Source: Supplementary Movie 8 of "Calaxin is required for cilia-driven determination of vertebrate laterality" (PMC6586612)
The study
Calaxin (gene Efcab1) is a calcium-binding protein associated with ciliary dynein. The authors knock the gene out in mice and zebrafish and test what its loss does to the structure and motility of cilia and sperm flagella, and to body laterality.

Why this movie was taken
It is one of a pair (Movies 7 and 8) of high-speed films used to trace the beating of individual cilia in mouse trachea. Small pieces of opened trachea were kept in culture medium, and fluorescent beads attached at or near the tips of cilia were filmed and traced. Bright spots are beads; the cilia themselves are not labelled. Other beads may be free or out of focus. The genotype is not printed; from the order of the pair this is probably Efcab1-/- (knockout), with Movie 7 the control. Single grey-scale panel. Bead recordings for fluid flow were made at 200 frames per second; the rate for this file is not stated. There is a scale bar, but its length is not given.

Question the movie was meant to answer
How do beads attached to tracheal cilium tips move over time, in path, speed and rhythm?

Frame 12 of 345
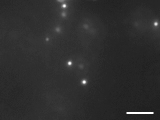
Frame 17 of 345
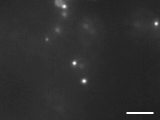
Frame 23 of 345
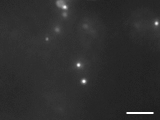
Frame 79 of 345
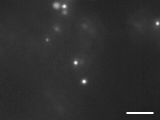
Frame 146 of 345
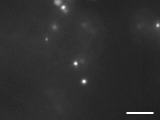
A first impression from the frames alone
The tip loop reverses its sense for one slow cycle and then reverts. In most kymograph cycles the outward crossing lies slightly to one side of the return crossing. In the cycle crossing near frames 81 and 94 the order is clearly swapped, with the widest separation of the film, followed by a cycle with almost none. The summary mentions the reversal but does not explore it. Established knowledge: motile cilia normally have a structurally fixed beat plane and a consistent sense of out-of-plane recovery. Inference: a transient reversal may be a change in which doublets lead the bend, a twist of the cilium, or a sideways push by a neighbour or by mucus. It is one cycle seen in projection, so a tilt of the beat plane could also produce it.

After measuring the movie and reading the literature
One beating airway cilium briefly reverses its loop
In 1 of 13 tracked beats of one mouse airway cilium, probably lacking the protein calaxin, the bead near its tip traced a wide loop in the opposite sense, straight after a stalled return stroke, and took several beats to recover; the cause is unknown.

What this event means in three dimensions cannot be tested here: the film is a flat projection of one cilium, neighbours are unlabelled, and there is one comparable film.

Airway cilia push fluid with an effective stroke and return by a recovery stroke, so a bead near the tip draws a narrow loop. In this film, probably of a calaxin-knockout cilium, the loop usually runs in one sense. In 1 of 13 cycles, frames 76-103, it is wide and opposite: signed area -7.35 px^2, against -0.88 to +7.90 in the others. Both strokes exchange sides. Localisation noise is about 0.04 px and a simulated straight path gives almost no area. Raw frames show it too. The observation is real.

It is not a clean flip and return. The preceding recovery stroke stalls around frames 66-77 and stops short. Afterwards the loop stays thin until about frame 171, and it collapses again at 308-330. Measured relative to the lower bead, the three following cycles are reversed as well.

Loop width follows where the preceding recovery ended (rho -0.93; -0.91 without the reversed cycle; -0.90 on differences). The lower bead, usually in step, leads during the disturbance. I therefore favour a mechanical or coupling disturbance of a thin loop. Three results speak against a simple version: the reversed loop is much wider than the trend predicts; the phase link fails on cycle-to-cycle differences and its lag peaks after the reversal; and Movie 7 shows no reach-width relation.

Tilt is a strong rival, because tracheal strokes differ in height (PMC6197291). A change inside the axoneme is possible: Supplementary Fig. 3 shows mutant tracheal cilia missing outer arms mainly on doublets 8 and 9. Nothing in the film singles it out.

Movie 7, the probable control, keeps one sense in 27 of 27 cycles. But its loop width varies at least as much in pixels, around a wider mean, so staying on one side is easier. No genotype claim follows from one cilium each.

The source paper reports slower beating and slower recovery in mutant trachea, not loop sense; Fig. 3e marks recovery on the same side in all three mutant paths, one with a kink. Transient waveform changes during phase slips are known in Chlamydomonas (PMC3973360). What is new is one reversed loop in one tracheal cilium. Three-dimensional tracking of many mutant and control cilia under equal bead load would decide.

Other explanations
1. Change in tilt of a nearly planar beat, three-dimensional sense constant: about 25%. For: loops pass through zero width before and after; tracheal strokes differ in height (PMC6197291), so tilt can give either projected sign. Against: no direct evidence; bead width and brightness unchanged but too insensitive to decide.
2. Intrinsic axonemal switch or twist without calaxin: about 15%. For: the jump beyond the graded trend; Supplementary Fig. 3 shows outer arms missing in mutant tracheal cilia mainly on doublets 8 and 9 (about 80% and 67% present, read off bars, N=15 axonemes), a possible source of unstable bending; 0 of 27 control cycles reverse. Against: one cycle in one cilium; simultaneous phase disturbance; Movie 7's loop width varies more in absolute terms (SD 0.60 px) than this film's other 12 cycles (SD 0.37), and its wider mean loop (2.08 against 0.46 px) makes a sign change harder. The reversed width lies about 3.3 of Movie 7's SDs from this film's mean (inference), so control-sized variation makes it unusual but not impossible.
3. Bead shifting on its attachment: about 3%. Against: left turning points stay at x 68.8-70.2 and the ordinary loop returns.
4. Tracking, saturation, drift or frame artefact: under 2%.

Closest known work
Nearest: PMC6197291 (passages opened): 3D tip-bead tracking of single demembranated mouse tracheal cilia. Same: tip bead, asymmetric strokes, load changes the path (optical trapping gives nearly linear longitudinal oscillation). Differs: isolated cilia, no sense reversal in passages read. 
PMC3973360 (passages opened): Chlamydomonas phase slips, in which one flagellum switches for whole beats to another waveform and returns. Same: transient waveform change with lost phase locking. Differs: alga, faster beat, no loop reversal in passages read.
PMC12517402 (passages opened): Tetrahymena tip beads rotate counterclockwise in 3D; constant sense.
PMC10139691 (passages opened): zebrafish calaxin mutants partly lose outer arms, with irregular Kupffer's vesicle cilia and abnormal sperm waveform; no tracheal loops.
PMC3555913 (opened): quantum dots on mouse tracheal tips, asymmetric beat; no reversal.
PMC4518617, PMC3562218 (abstract openings only).
Left as new: one reversed tip loop in one live, probably mutant tracheal cilium, and its link within this record to a short preceding recovery stroke.

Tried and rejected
- Tracking noise, saturation, dim-neighbour bias: null areas at most 0.05 px^2.
- Stage drift or common motion: subtracting the lower bead keeps the reversal.
- Slowness alone: period against area rho -0.22, against width +0.16.
- Neighbour phase as a cycle-by-cycle predictor: fails on differences.
- Reach-width rule in Movie 7: not found, but its two half-strokes last equally long (7.8 and 7.7 frames), so the effective stroke could not be assigned with confidence.
- Upper bead group as driver: tracking unreliable there.
- Literature searches found no tracheal loop reversal; titles and abstracts only.

